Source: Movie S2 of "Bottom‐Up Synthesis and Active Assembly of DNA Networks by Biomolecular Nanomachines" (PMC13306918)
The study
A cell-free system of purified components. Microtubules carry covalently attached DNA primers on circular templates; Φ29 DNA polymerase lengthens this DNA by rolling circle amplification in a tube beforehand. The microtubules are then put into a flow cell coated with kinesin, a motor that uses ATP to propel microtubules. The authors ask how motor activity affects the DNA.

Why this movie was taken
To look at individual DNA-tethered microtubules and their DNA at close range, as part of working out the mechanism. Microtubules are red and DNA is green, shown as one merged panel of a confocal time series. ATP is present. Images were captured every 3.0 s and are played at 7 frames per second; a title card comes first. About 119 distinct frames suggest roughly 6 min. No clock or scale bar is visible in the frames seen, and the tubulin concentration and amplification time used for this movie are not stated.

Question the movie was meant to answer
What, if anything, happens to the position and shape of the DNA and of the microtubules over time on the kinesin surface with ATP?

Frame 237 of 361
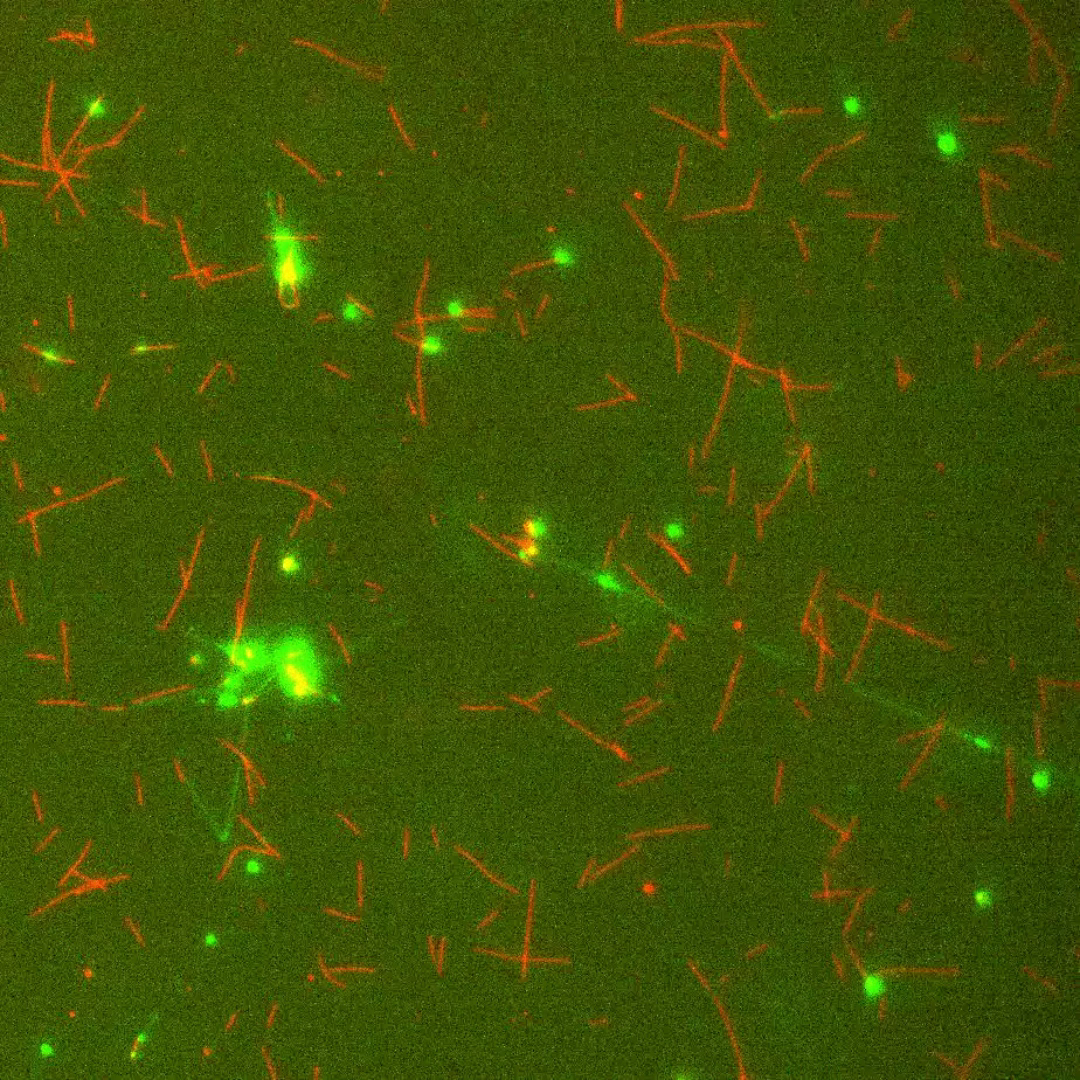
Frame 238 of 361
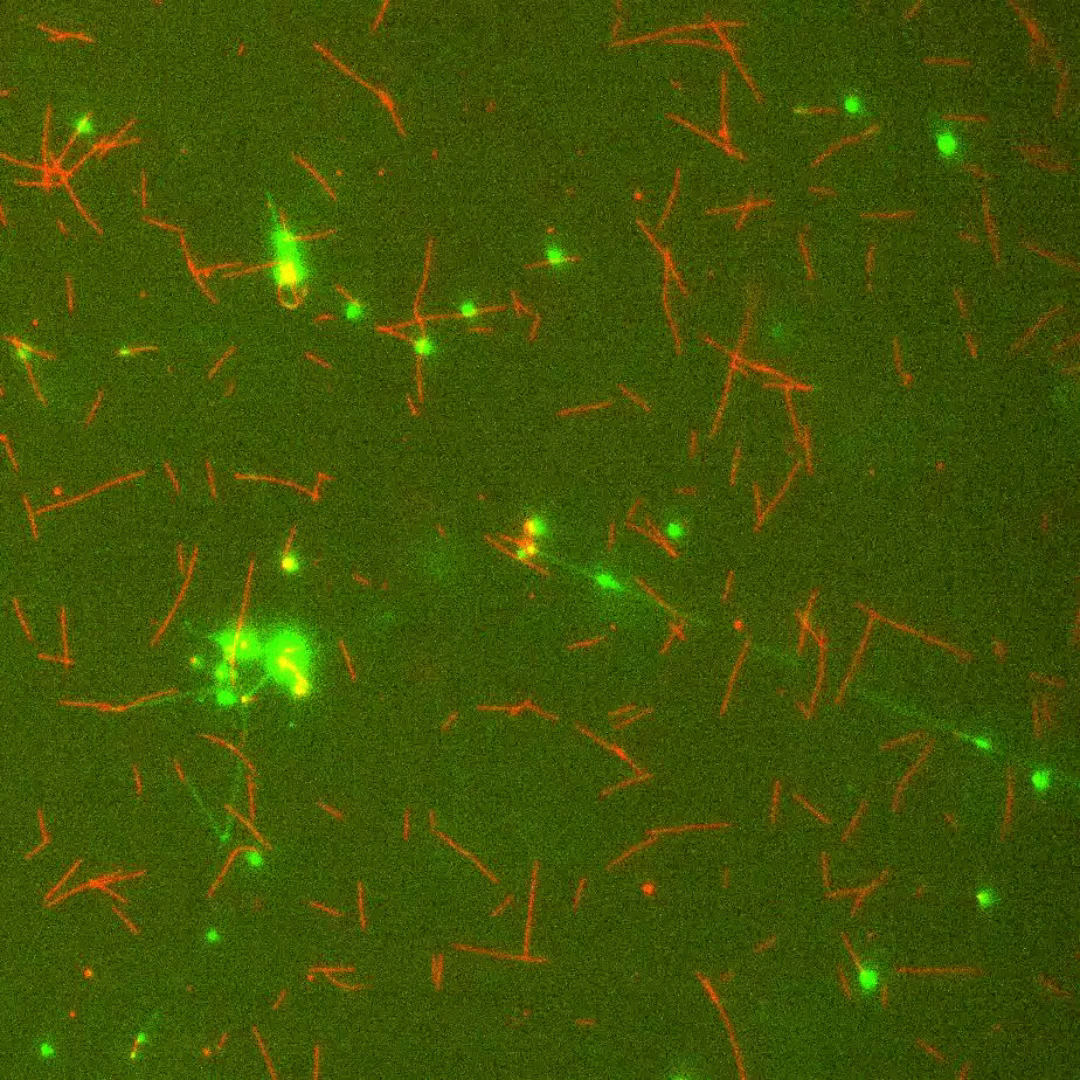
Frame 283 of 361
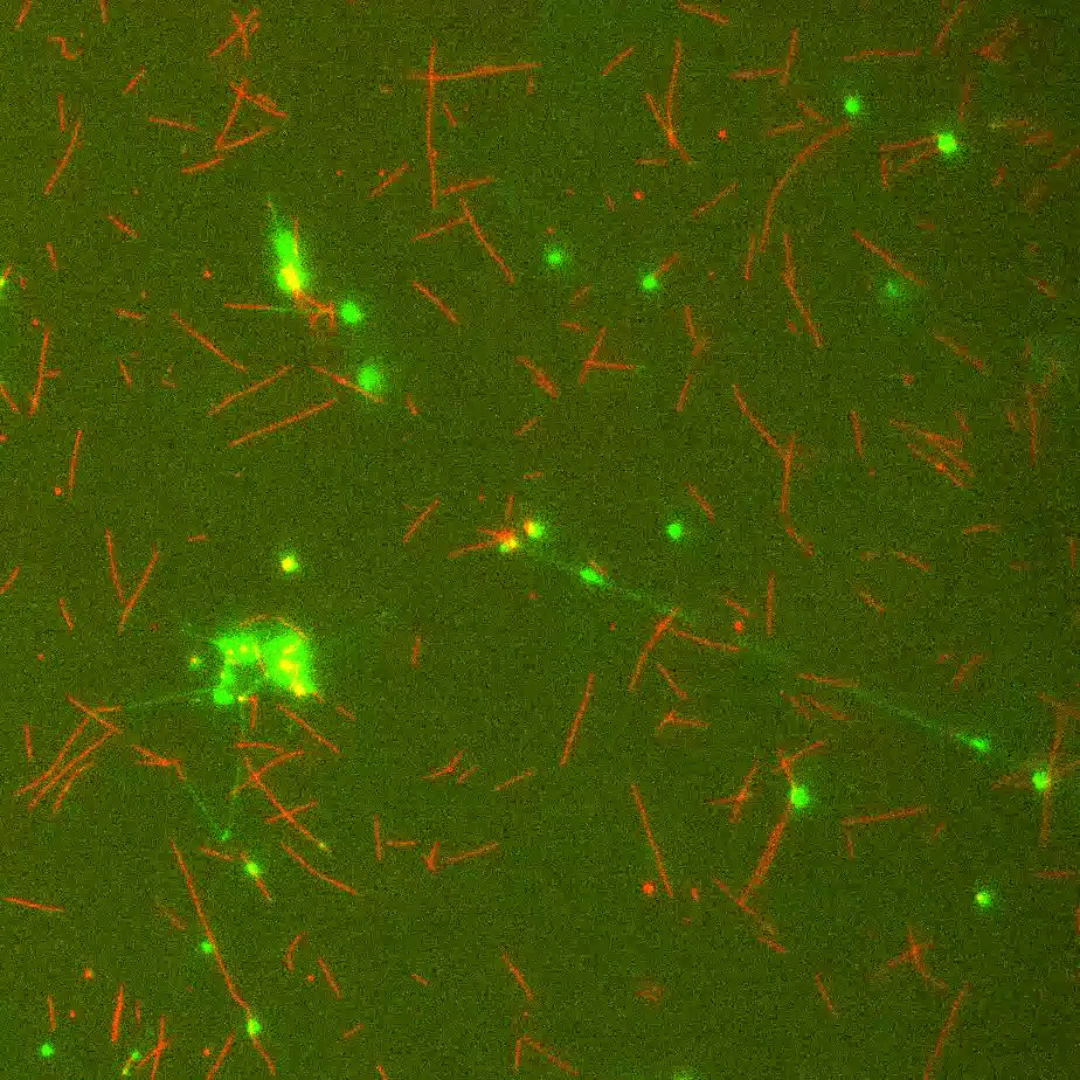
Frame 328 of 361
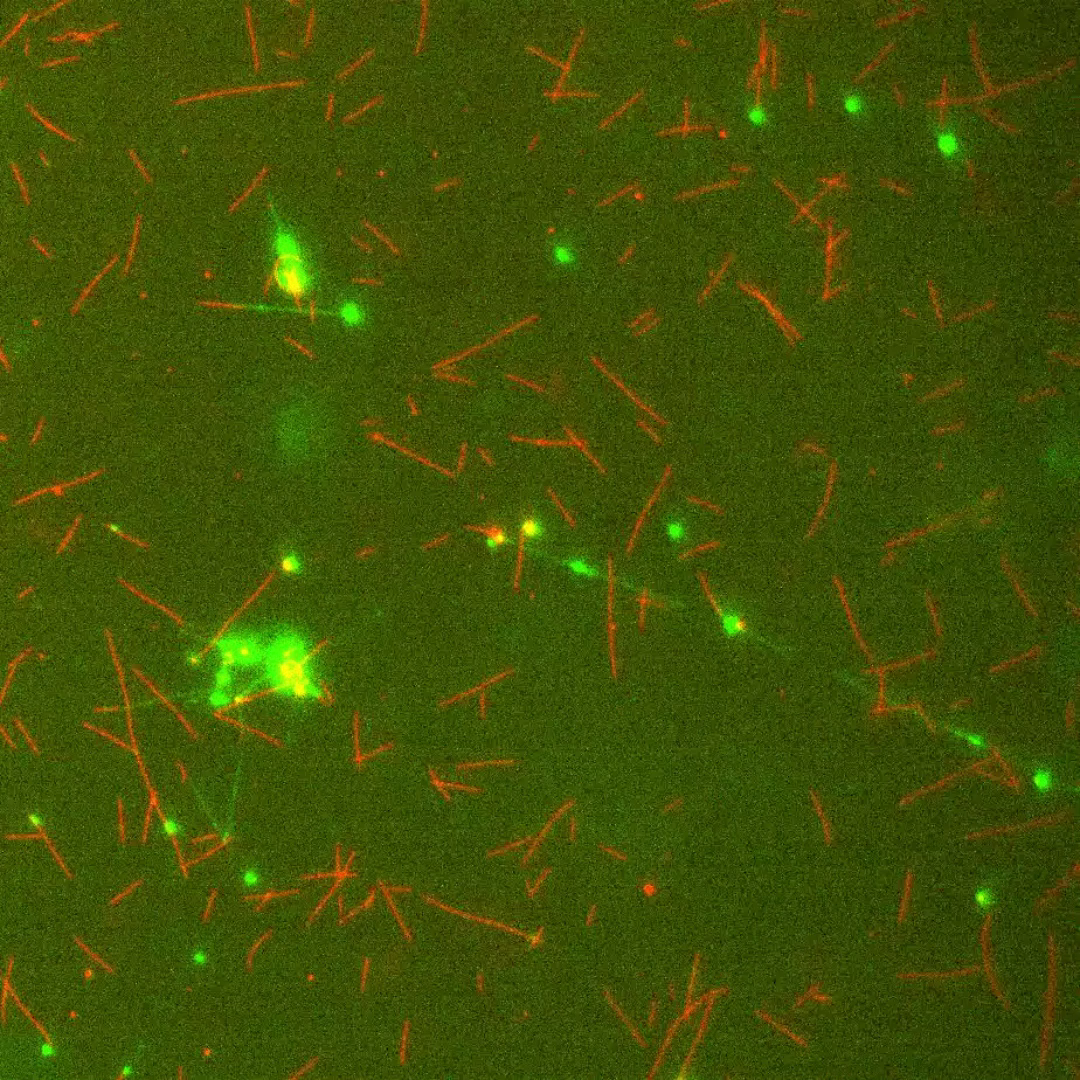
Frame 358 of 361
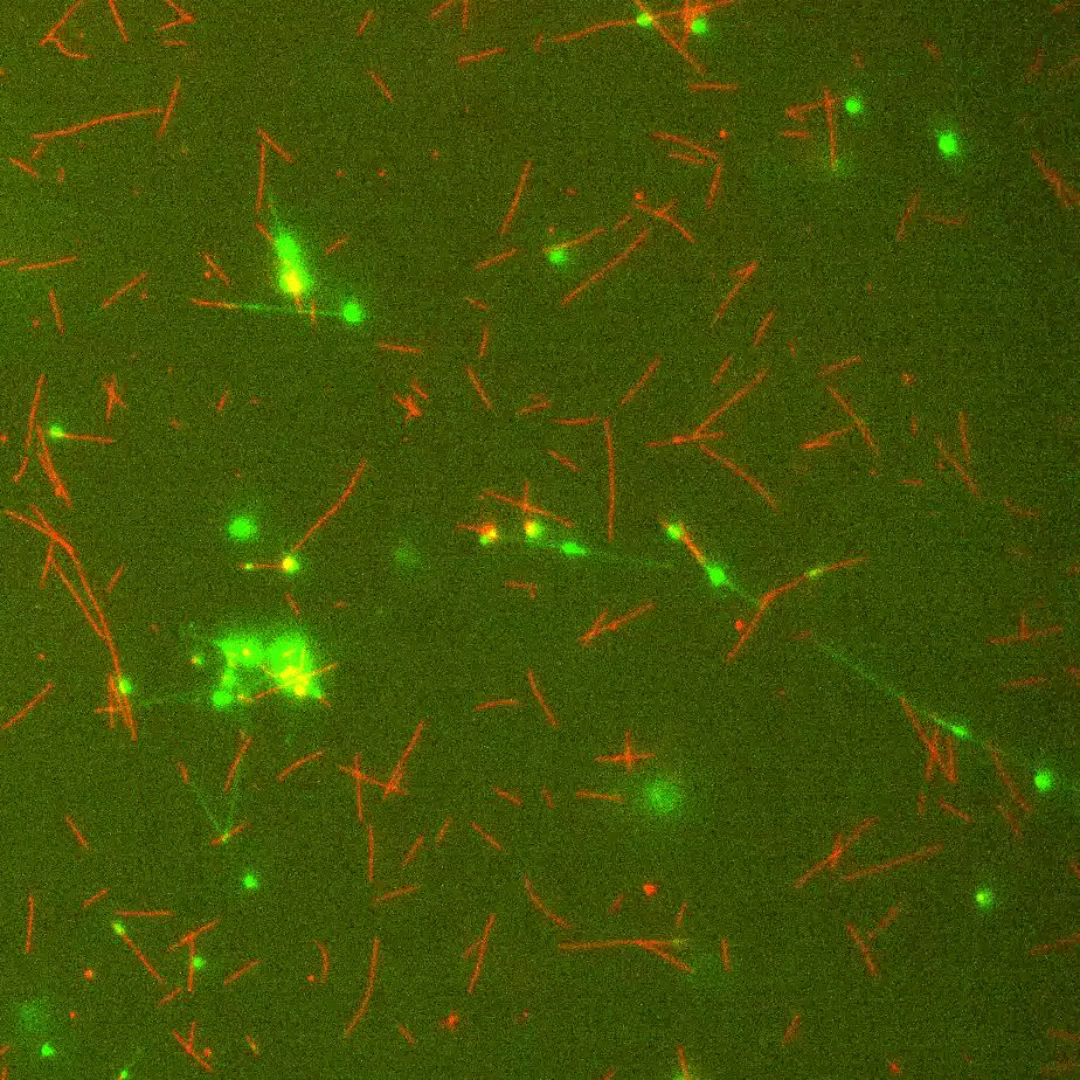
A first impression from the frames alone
A thread drawn from a fixed globule acts as a natural force gauge: its carrier slows steadily as the thread grows. Seen: a microtubule leaves the globule at about 2 µm per image, a thread appears, and the steps fall to about 1, then 0.6 to 0.2 µm as it grows from about 5-7 to nearly 10 µm. By frame 358 it advances only about 0.7 µm in roughly 20 s, while free filaments keep their speed. The globule stays fixed. Established: kinesin slows under opposing load, and single DNA strands stiffen as they are extended. Inference: the speed-versus-length curve of this one event could estimate DNA stiffness or the force of the motors on that filament. Pay-out of DNA from the globule against friction, or adhesion of the carrier, could give similar slowing.

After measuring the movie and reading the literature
Microtubule brakes when its DNA tether tightens
In one event, a motor-driven microtubule trailing DNA from a stuck clump ran at near-normal speed, then dropped within seconds to a crawl of under a tenth of normal speed as its thread drew straight, while most free neighbours kept going.

What could not be tested comes first. This is one event. The carrier is never released, no DNA is cut, and the adhesion control near its path rests on only six free-filament steps. The cause of this particular slowing is therefore inferred.

What is seen: in a 42-image movie at 3 s, a microtubule leaves a fixed DNA globule in steps of 1.2-2.0 µm. As its thread draws straight at roughly 7-8 µm, steps fall to 0.47, 0.39, 0.23 and 0.11 µm. It then creeps at 0.035-0.06 µm/s to 10.6 µm. The reader's late speed is right; "steadily" is wrong. Free filaments keep a median step of 1.7 µm in every window, although the slow tail of the population grows somewhat.

Tension in the DNA is the best explanation (about 75%). In Movie S3 one thread-bearing knot slows from 2.1 to 1.0-1.2 µm per image against a free median of 2.0. This is a halving, so the abrupt brake itself is not repeated. In the authors' Fig. 5B another carrier stands still and moves once its thread breaks. Evidence for the rival, local sticking: 5 of 878 fast filament pairs turned slow, some with little DNA, and a short red stub sits motionless on this very thread. But the carrier's is the only one of 11 slow sites that lasts more than 3 steps.

A knot on the thread tests where the added length comes from. It moves 0.80±0.035 µm per µm of tip advance. DNA paid out only from the globule predicts 1, and only at the microtubule 0; both fail. Uniform stretching predicts 0.86, so the thread stretches nearly but not exactly uniformly, a little more near the microtubule. Brightness per length did not fall, but the rescaled merged video makes this weak.

The source paper already states that motor force and DNA elasticity balance at full extension and that motion resumes on breakage (Fig. 5). It plots no speed against length. Figures 1, 3 and 5 and the whole supplement text were checked. The gauge idea exists in calibrated form: kinesin DNA tensiometers run at near-unloaded speed, then stall, and nanosprings report stall force.

This event cannot give force or stiffness: motors, strands and rest length are unknown. What remains is a single quantified example, and an untested hint of slow lengthening without dimming.

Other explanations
(1) Local adhesion, defect or dead motors: about 20%. For: untethered filaments sometimes stall and a stub is stuck on the thread. Against: the carrier keeps creeping for 17 images, the only slow site lasting more than 3 steps. (2) Pay-out only from the globule against friction: predicts knot/tip slope 1; measured 0.80±0.035, so rejected as the sole source. Pay-out only at the microtubule end predicts 0; also rejected. A mixture with a slight excess near the microtubule is allowed. (3) ATP loss: disfavoured by a constant median, though the slow tail grows. (4) Drag of free globule cargo: disfavoured; green-bearing filaments move 1.56 µm per image, slightly below the rest. (5) Repeated or spliced frames: excluded; distinct images fall every 4-5 video frames.

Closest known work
Nearest opened: PMC13384492 (passages), DNA tensiometer: kinesins run near unloaded speed almost to the ~1 µm DNA contour length, then stall. Same run-then-brake shape and same idea; differs in single motors and a defined DNA spring. PMC13016605 (passages): calibrated origami nanospring giving KIF1A stall force from fluorescent extension. PMC13306918 (source, opened): force balance and release stated. PMC6904222 (abstract only): multi-kinesin force-gliding assay. The source's refs 40-43 on DNA stretched by gliding microtubules were not opened. Left as new: only the time course of one multi-motor event and the knot measurement.

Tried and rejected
Steady slowing: rejected. Force curve: not fitted, rest length and motor number unknown. 'Other filaments cross the same place freely' was dropped: only 6 usable nearby steps. Uniform stretching was narrowed after the regression (0.80, not 0.86). Trailing-tip tracking failed where filaments overlap (images 31, 35, 36), so the leading tip was used. Automatic S3 separation failed in several images and was replaced by knot tracking; the S3 lower thread end is not quoted because its tracking was unreliable. Long-thread tracking first failed, redone. S5 breaks were not tracked.

